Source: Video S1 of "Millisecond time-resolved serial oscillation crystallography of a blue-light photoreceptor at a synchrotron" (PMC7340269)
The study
The authors develop a room-temperature X-ray crystallography method that merges short rotation wedges from fewer than 100 crystals, and use it to follow a photoreaction in crystals of the LOV2 domain of phototropin-2 from Arabidopsis thaliana (AtPhot2LOV2, protein made in E. coli). The domain binds the chromophore FMN and has a dark state and a light state.

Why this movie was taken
It documents the illumination used to photoactivate a crystal. There are no cells; the sample is a protein crystal, in a single camera view. A weak, attenuated 470 nm LED shines on it from the top-right corner. No dye is added: the signal is the protein's own fluorescence. The dark state absorbs between 400 and 490 nm and fluoresces under 470 nm light; the light state absorbs mainly between 350 and 450 nm and does not. Green scale bars, 100 µm; a red and blue crosshair is overlaid. No clock is printed, and the frame interval and the LED power for this recording are not stated.

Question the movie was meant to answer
How does the crystal's fluorescence behave in space and time under LED illumination?

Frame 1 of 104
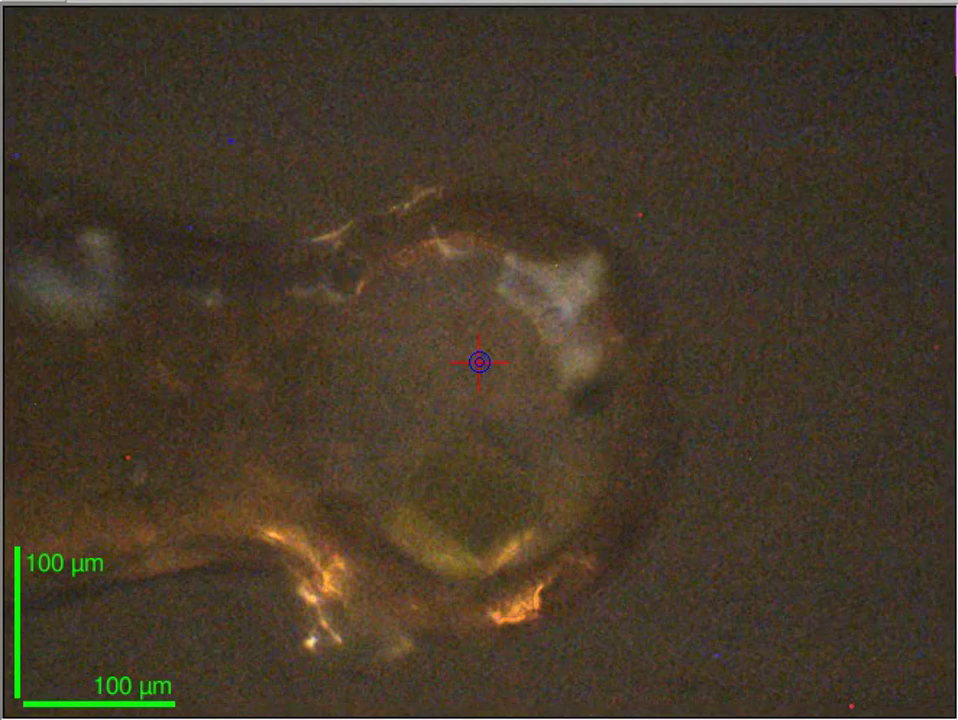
The sample is a single crystal of the LOV2 domain of phototropin-2, a plant blue-light receptor, held in a mounting loop. Each protein molecule binds one FMN, which captures the light. From other work on LOV domains, an absorbed blue photon raises FMN to an excited singlet state. The flavin then either fluoresces or crosses to a triplet, which bonds with a nearby conserved cysteine. This flavin–cysteine adduct is the light state. It no longer absorbs appreciably at 470 nm, so it stops fluorescing, and it reverts to the dark state thermally over seconds to minutes. Fluorescence under the LED therefore reports the dark-state molecules that are both still unconverted and reached by light. The experiment asks where and how fast that population is used up, given that densely packed FMN may shade molecules deeper in the crystal.

For now the crystal, roughly 100 µm across at the bottom of the loop, shows no strong emission. Its body is dim and tinted, as expected for flavin absorbing blue light, and its brighter lower facets probably refract ambient light, since the loop's edges glint too. The LED is apparently off, so most molecules are probably in the dark state, although low fluorescence alone cannot prove this.

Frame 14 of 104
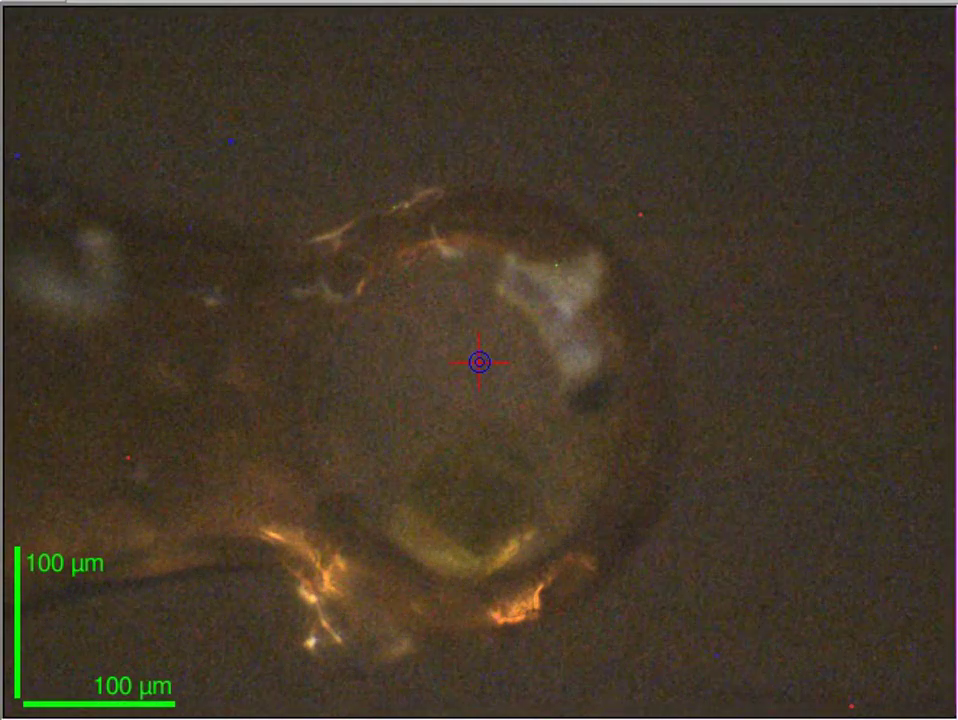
The crystal shows no visible change: its body stays dim and tinted, its lower facets keep the same faint glow, and no emission rises or spreads from the side facing the LED. The LOV2 molecules therefore show no sign of net photoconversion yet, and the LED is probably still off.

This steadiness is a useful baseline. Forming the flavin–cysteine adduct removes absorption above about 450 nm, so large-scale conversion should make the crystal paler, yet its tint holds. The dim viewing light is thus not visibly driving the population toward the light state. A small fraction could still be converting and reverting in balance, which this camera would not resolve. Any later burst of fluorescence can be judged against this level, with the steady facet glow, probably mostly refracted light, treated as background.

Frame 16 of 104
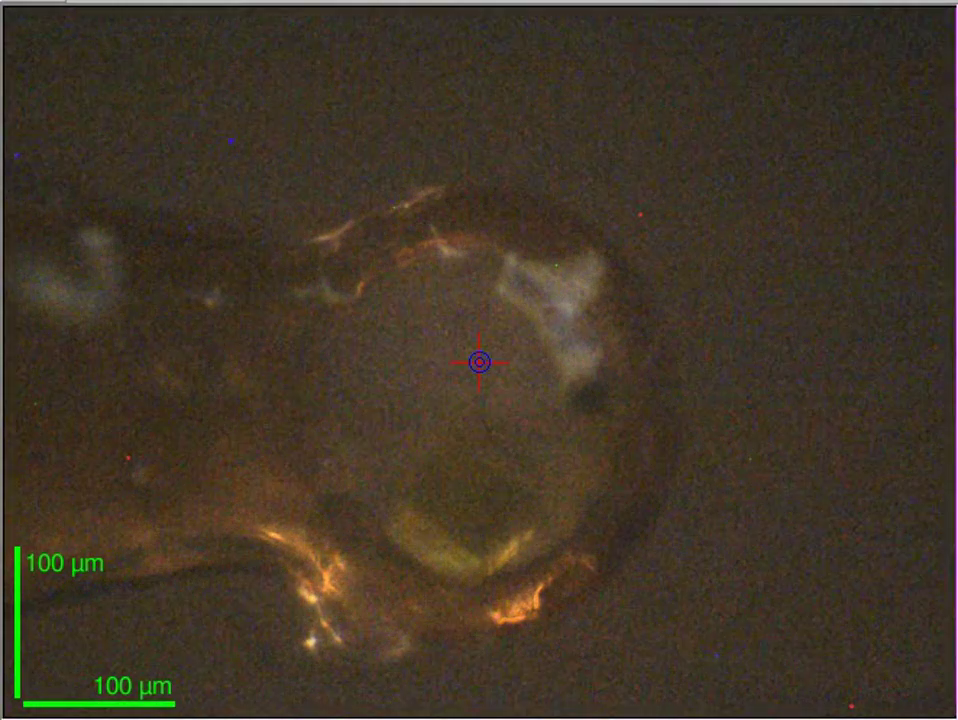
The LOV2 crystal stays at its resting baseline: its body keeps the same dim tint, its lower facets glow no more than before, and no emission appears on the side facing the LED. Nothing here indicates that the flavins are being excited strongly enough to fluoresce visibly, or that a detectable fraction has been converted to the flavin–cysteine adduct.

The LED is probably still off. A crystal already driven to the light state could also be dark, but it should have lost its blue absorption and look paler, so the persistent tint favours a mostly dark-state population still available to respond.

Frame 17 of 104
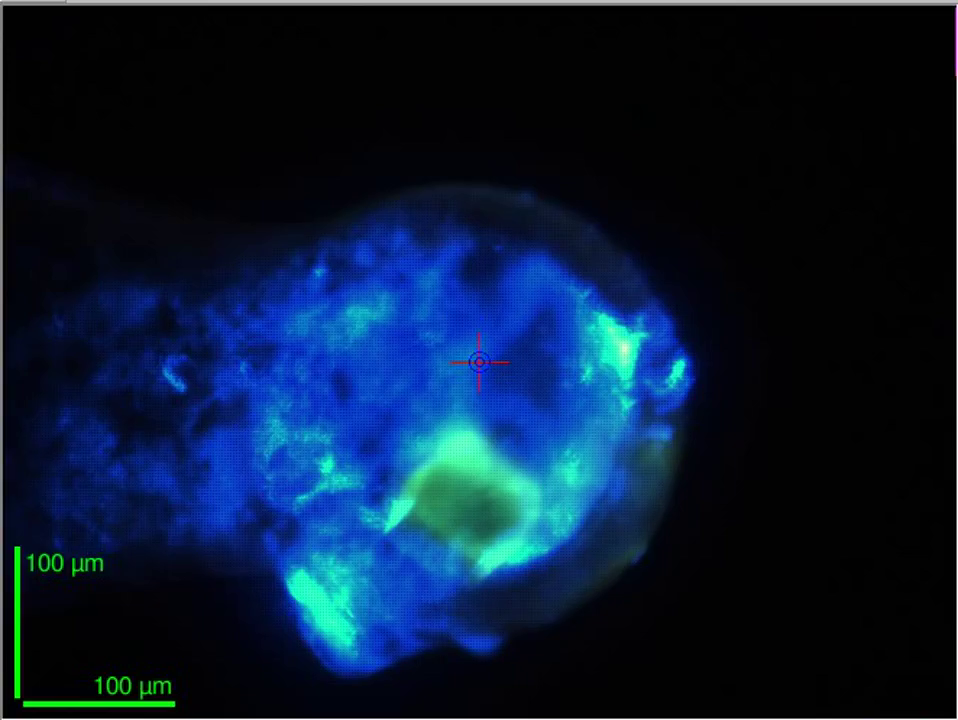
The LED has come on, and the crystal's LOV2 molecules respond within one frame: flavins along the apex and the flank facing the lamp now emit brightly, while the core emits only dimly. Singlet flavin fluoresces within nanoseconds, so this onset is effectively instantaneous for the camera. It supports the earlier inference that the LED was off and shows that many molecules were still in the dark state.

The bright outer zone around a dim core probably reflects shading. Densely packed dark-state FMN near the lit surfaces absorbs most of the 470 nm light, leaving few photons for molecules deeper in: emission at the apex falls to about a third within roughly 25 µm. The core also blocks the scattered LED light seen across the surrounding loop, passing less than half as much, as expected if its flavins still absorb blue. Some outer molecules may already be forming adduct, but a single lit frame cannot show this. The loop patches are probably largely scattered LED light. The crystal's thin bright edges may mix scatter with flavin emission that leaves through the facets, so they are poor measures of local fluorescence.

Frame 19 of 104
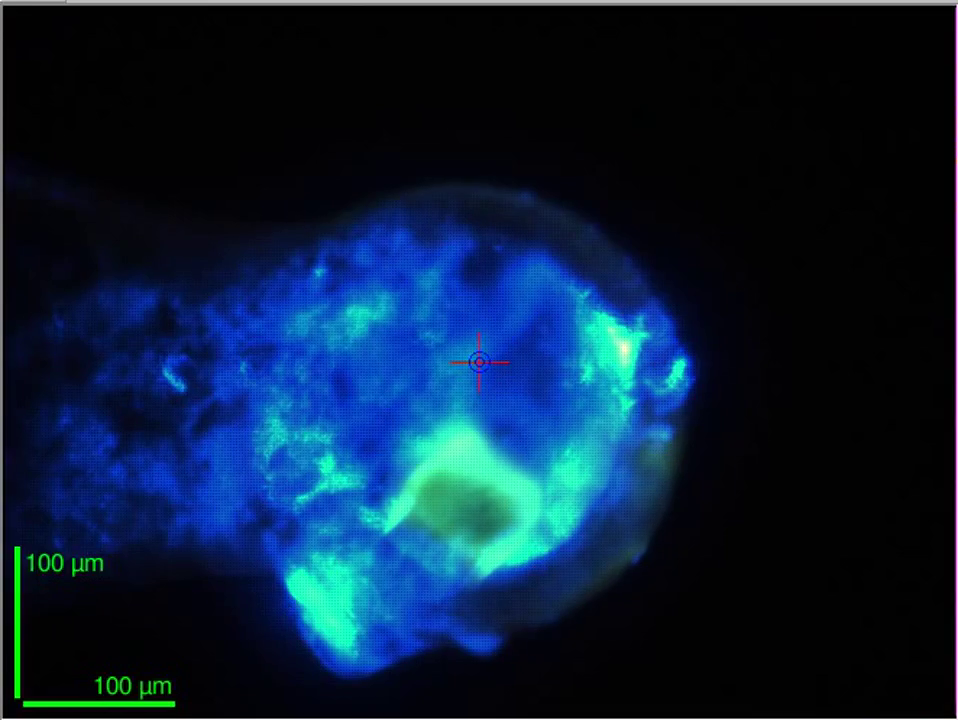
The LOV2 crystal keeps the same emission pattern, with a bright apex and flanks around a shaded core, and the apparent gain is not a photochemical change. Crystal and non-responding loop both brighten by about a fifth, which a lamp still rising, or a first lit frame exposed only partly, would produce. Once this common gain is allowed for, the dim core occupies the same area as before, so light has not yet measurably reached deeper molecules.

The one departure is slight: the lamp-facing flank gains less than the rest, while the core keeps pace or gains a little more. That is the direction expected if the molecules receiving most photons are the first to form flavin–cysteine adduct and stop absorbing, but the difference is too small to prove depletion. The apex has not lost ground, so most dark-state protein there is still available. The uniform gain of the loop patches fits scattered lamp light.

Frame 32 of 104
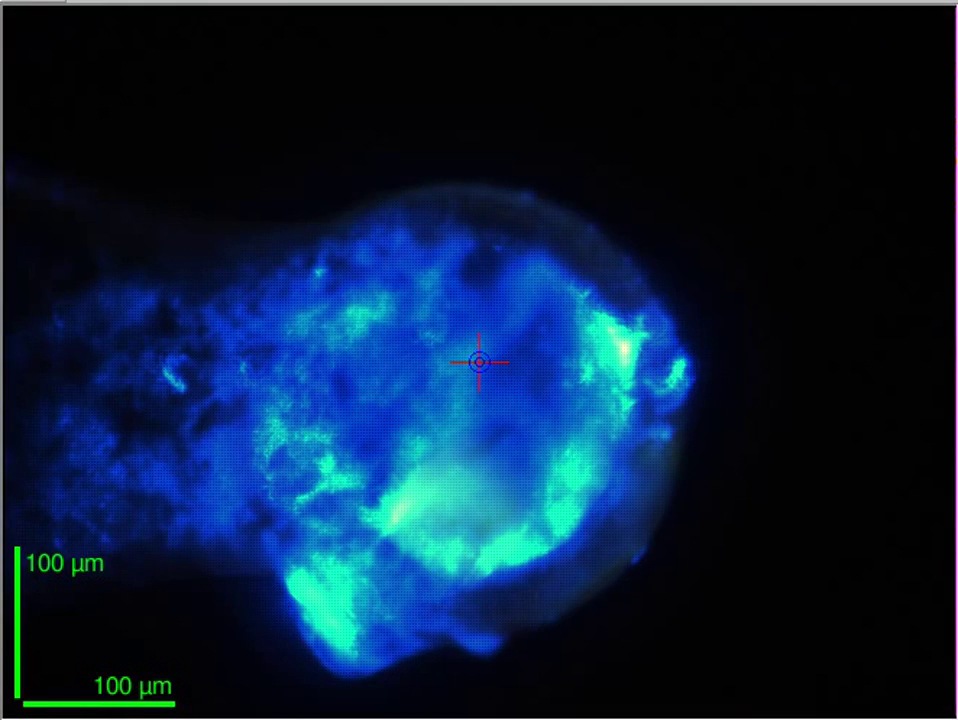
The photoconversion front is moving through the crystal: LOV2 molecules nearest the lamp are running out of dark state, and those deeper in are now being excited. The lamp-facing flank and apex, brightest before, have lost roughly nine tenths of their emission, and the flank led the apex. The core meanwhile brightens, peaking near frame 30. As outer flavins form adduct they stop absorbing 470 nm light, so the crystal probably clears layer by layer and light reaches molecules they had shaded. The clearing shows directly too: scattered lamp light behind the core, about half as bright as in the surrounding loop at frame 19, now comes through at nearly the same level.

The crystal as a whole emits only about half of its frame 19 level, because the newly lit core does not make up for the exhausted outer layers. The far corner keeps brightening, which could be newly reached protein or lamp light the clearing crystal now lets through.

The surrounding loop barely changes, which argues against a brightening or moving lamp and suggests its patches are scattered lamp light or flavin that cannot form adduct. Irreversible bleaching could produce a similar front; recovery in darkness would separate the two.

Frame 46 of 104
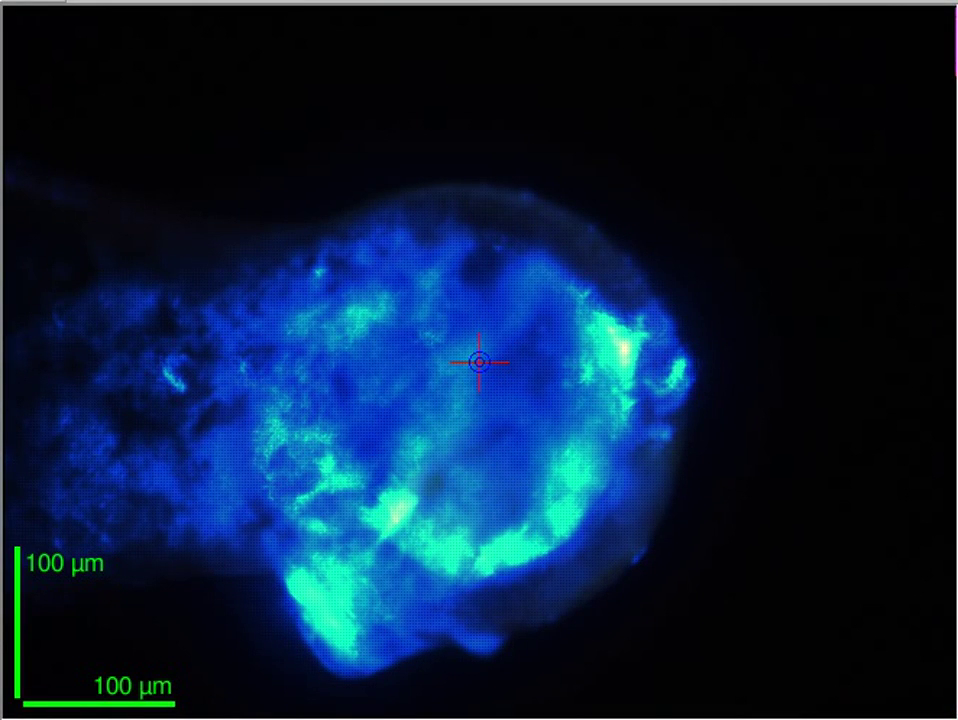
The LOV2 crystal is now largely depleted of fluorescent dark state: the photoconversion front has run inward toward the side away from the lamp. Emission above its final level has fallen to about a fifth of the frame 19 value by frame 39 and about a tenth now. The deepest lower interior lags, and still holds nearly half of its own modest peak, so the last protein to convert is the protein that was most shaded. Because the surrounding loop stays equally bright, the molecules have stopped responding rather than the lamp weakening. The slowing may mean that the pool is nearly exhausted, that adduct formation is approaching balance with thermal reversion, or both; non-convertible flavin or scatter could add to the haze.

The far corner rose while the crystal cleared and has held since about frame 37, where fluorescent protein would have faded. It is probably scatter lit through the converted crystal, so it reports clearing rather than unconverted LOV2. The lower edge dimmed and then steadied, so it mixed flavin emission with scatter. Bleaching is still not excluded.

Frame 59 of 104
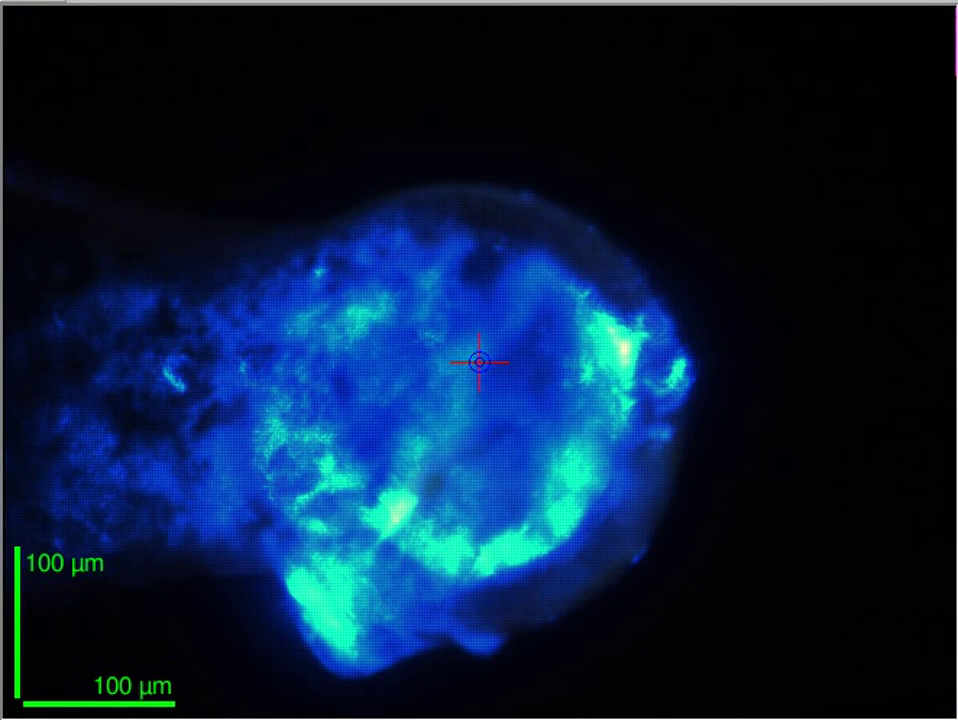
The LOV2 crystal finishes its conversion and settles toward a steady state under continuous blue light. The most shaded interior loses its remaining emission, mostly by about frame 51, and the whole crystal's emission above its final level drops from about a tenth of the frame 19 value to about 2%. The bright far corner and the lower edge hold their levels, and nothing recovers, so almost no visible reserve of unconverted protein is left to deplete.

This fits a photostationary state, in which molecules that revert thermally to the dark state are excited and form the flavin–cysteine adduct again. In crystals of this same domain under steady 470 nm light, 60–90% of molecules carry the adduct and the rest resemble the ground state (PMC9634615), so a residual fluorescent fraction is plausible. Individual molecules would keep cycling while the total emission stays constant. A fully converted crystal lying over steady scatter or non-convertible flavin would look the same, as would one whose flavins had already bleached, so the plateau alone cannot show that turnover continues. A dark interval followed by renewed illumination would test this: reversible adduct should restore the initial flash, whereas bleached flavin should not.

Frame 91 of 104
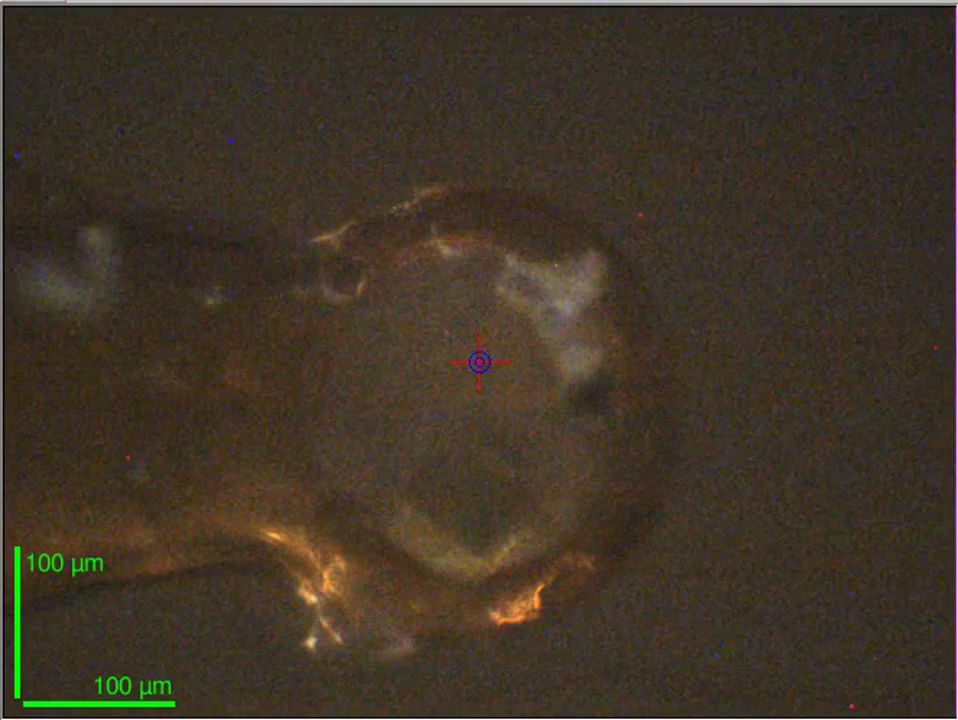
The LOV2 crystal is no longer being driven by blue light, so any flavin–cysteine adduct can now revert thermally without being formed again as fast. The plateau lasted to frame 89 with almost no further fading. Crystal and loop then dim together by about a fifth at frame 90, and the emission is gone at frame 91. This joint loss means the LED was switched off, probably partway through frame 90: photoconversion cannot darken the non-photoactive loop. It also shows that the residual haze depended on LED light, without telling fluorescence from scatter.

Under ambient light the crystal now shows that its flavins changed. Its body and lower facets have lost most of the tint they had before illumination, and the body passes nearly as large a share of blue as the neighbouring loop. Loop and background keep their colour balance, so this belongs to the crystal. Loss of blue absorption is what adduct formation predicts, and it agrees with the loss of fluorescence, although bleached FMN would also be pale.

The crystal keeps its outline, so conversion caused no gross visible damage. Dark-state protein is probably re-forming, but without excitation its fluorescence is invisible.

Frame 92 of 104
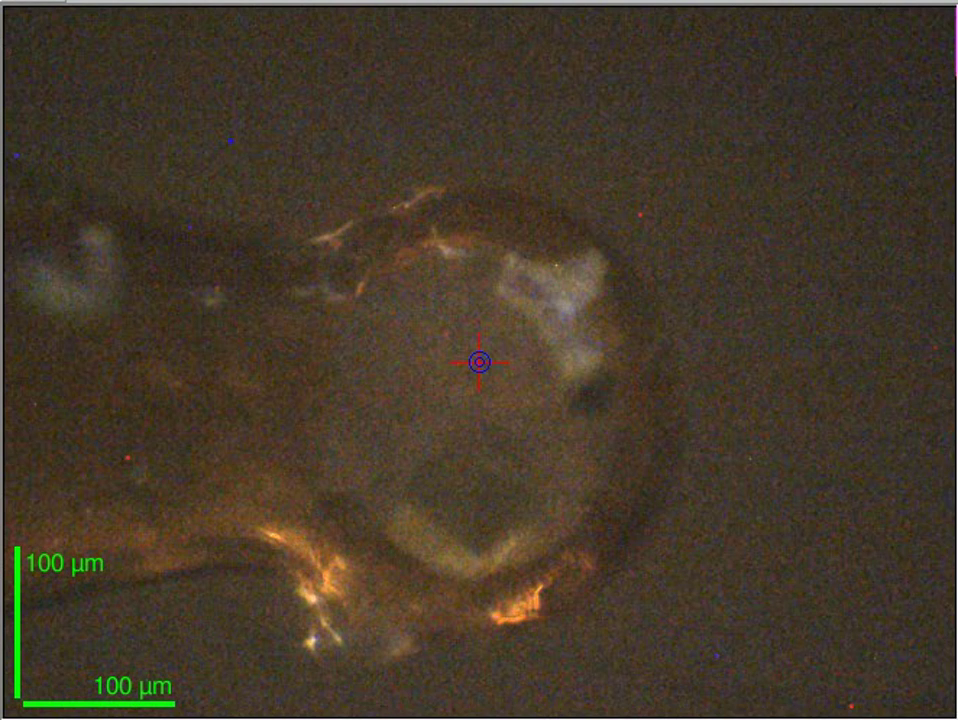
The LOV2 crystal stays in the dark interval with no visible change. Its body and lower facets stay as pale as one frame earlier, so blue absorption shows no return, and neither the crystal nor the loop emits. The slightly brighter view and crisper outlines are shared by the whole field, so they say nothing about the flavin.

Any thermal breakage of the flavin–cysteine bond gives no fluorescence here, because re-formed dark-state protein emits only when 470 nm light excites it. In crystals of this same domain the adduct relaxes with a time constant of about 40 s, against 6 s in solution (PMC9634615). A single frame step therefore probably covers only a small part of recovery, although the frame interval is not stated. Reversible conversion and bleaching remain unseparated.

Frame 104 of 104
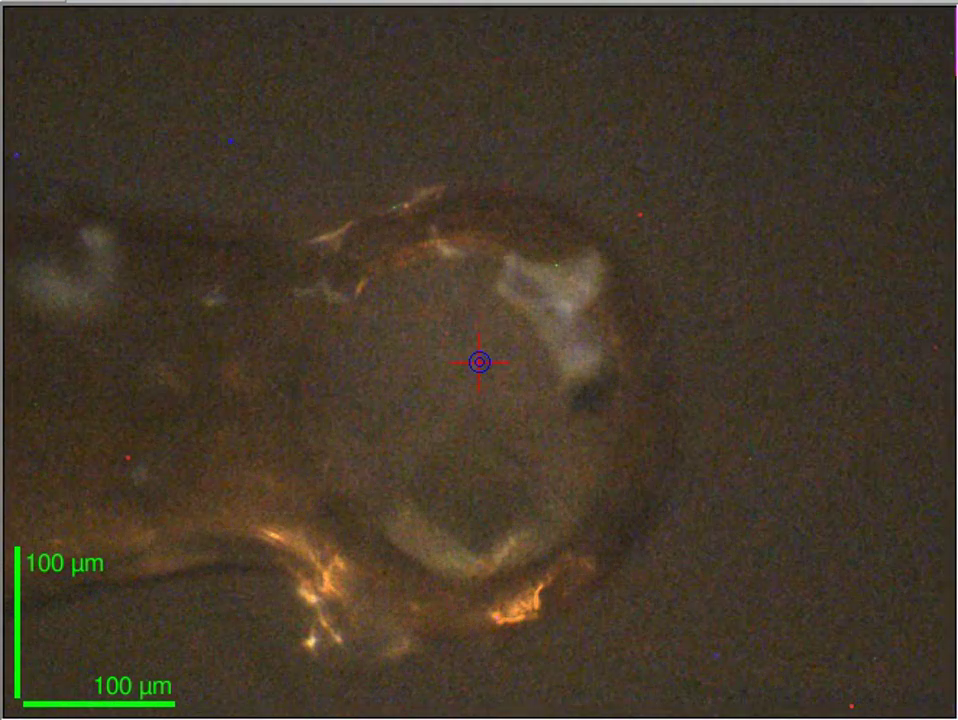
The LOV2 crystal remains in the dark interval to the end of the movie with no visible recovery. Its body and lower facets stay paler than before illumination, with no drift back toward the original tint, while neither crystal nor loop emits. Flavin–cysteine bonds may be breaking and restoring dark-state FMN, but too few have done so for blue absorption to return visibly.

A lasting loss of tint is expected if these frames span much less than the roughly 40 s relaxation known for such crystals, and bleached FMN would look the same. With the frame interval unknown, the movie cannot choose. The tint loss does add a second sign of conversion beside the fluorescence: the crystal lost its blue absorption as well as its emission.

The movie thus shows a rapid onset, a front of fluorescence loss moving away from the lamp, a plateau, and a persistently pale crystal afterwards. That fits layer-by-layer photoconversion, but with no second illumination, reversibility is not shown and bleaching is not excluded.

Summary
LOV2 holds an FMN that, in the dark state, absorbs 470 nm light and either fluoresces or, as known from other LOV domains, bonds to a cysteine. This adduct is the non-fluorescent light state. No clock or frame interval is given, so times are frame numbers. Until frame 16 the crystal showed only its flavin tint. At frame 17 the LED came on, and flavins near the apex and lamp-facing flank emitted within one frame, while the core stayed dim, shaded by outer flavins. The gain by frame 19 was shared by crystal and loop, so it came from lamp or exposure. The lamp-facing side then faded while the core brightened to a peak near frame 30. Total emission above its final level halved by about frame 32, was a tenth of its peak near 46 and about 2% at 59; the most shaded interior faded last, half-gone near frame 45. A plateau held to frame 89. The LED went off around frame 90 and stayed off to 104. The crystal was then paler than before, with no return of tint.

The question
Fluorescence starts within one frame of illumination, is brightest near the lamp-facing surfaces, then is lost as a front moving from that side through the crystal, ending in a low steady level. The movie answers the spatial pattern and order of events clearly: frame 17 shows onset and shading, 32 the front midway, 46 depletion with the deep interior lagging, 59 the near-plateau. Timing is answered only partly, because the frame interval and LED power are unknown and no rate per second can be given. The front fits layer-by-layer conversion to the light state, and scattered lamp light coming through the core as it converts supports clearing. Bleaching is not excluded, since no second illumination tests recovery, and scatter obscures the residual level.

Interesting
1. The crystal lost most of its flavin tint between the frames before and after illumination, and had not regained it by 104. Loop and background kept their colour balance, so a camera shift is unlikely. Adduct in such crystals relaxes over about 40 s (PMC9634615), so persistence fits a short dark interval; bleached FMN would look the same. Fairly sure of the loss, unsure of the cause. Test: absorption spectra during dark recovery, then a second flash.

2. Emission at the apex in frame 17 falls to about a third over roughly 25 µm, which may approximate the penetration of 470 nm light. If so, short illumination would leave mixed states within one crystal. Low confidence, because the view is a projection. Test: vary crystal thickness or use a weakly absorbed wavelength, and compare light-state occupancy by depth using a microfocus beam.

3. A faint glow in the loop rim beside the crystal fades over the same frames as the crystal's emission, while loop patches stay constant. The rim probably relays crystal fluorescence, though dissolved LOV2 is possible. Low confidence. Test: emission filter and an empty loop carrying mother liquor.

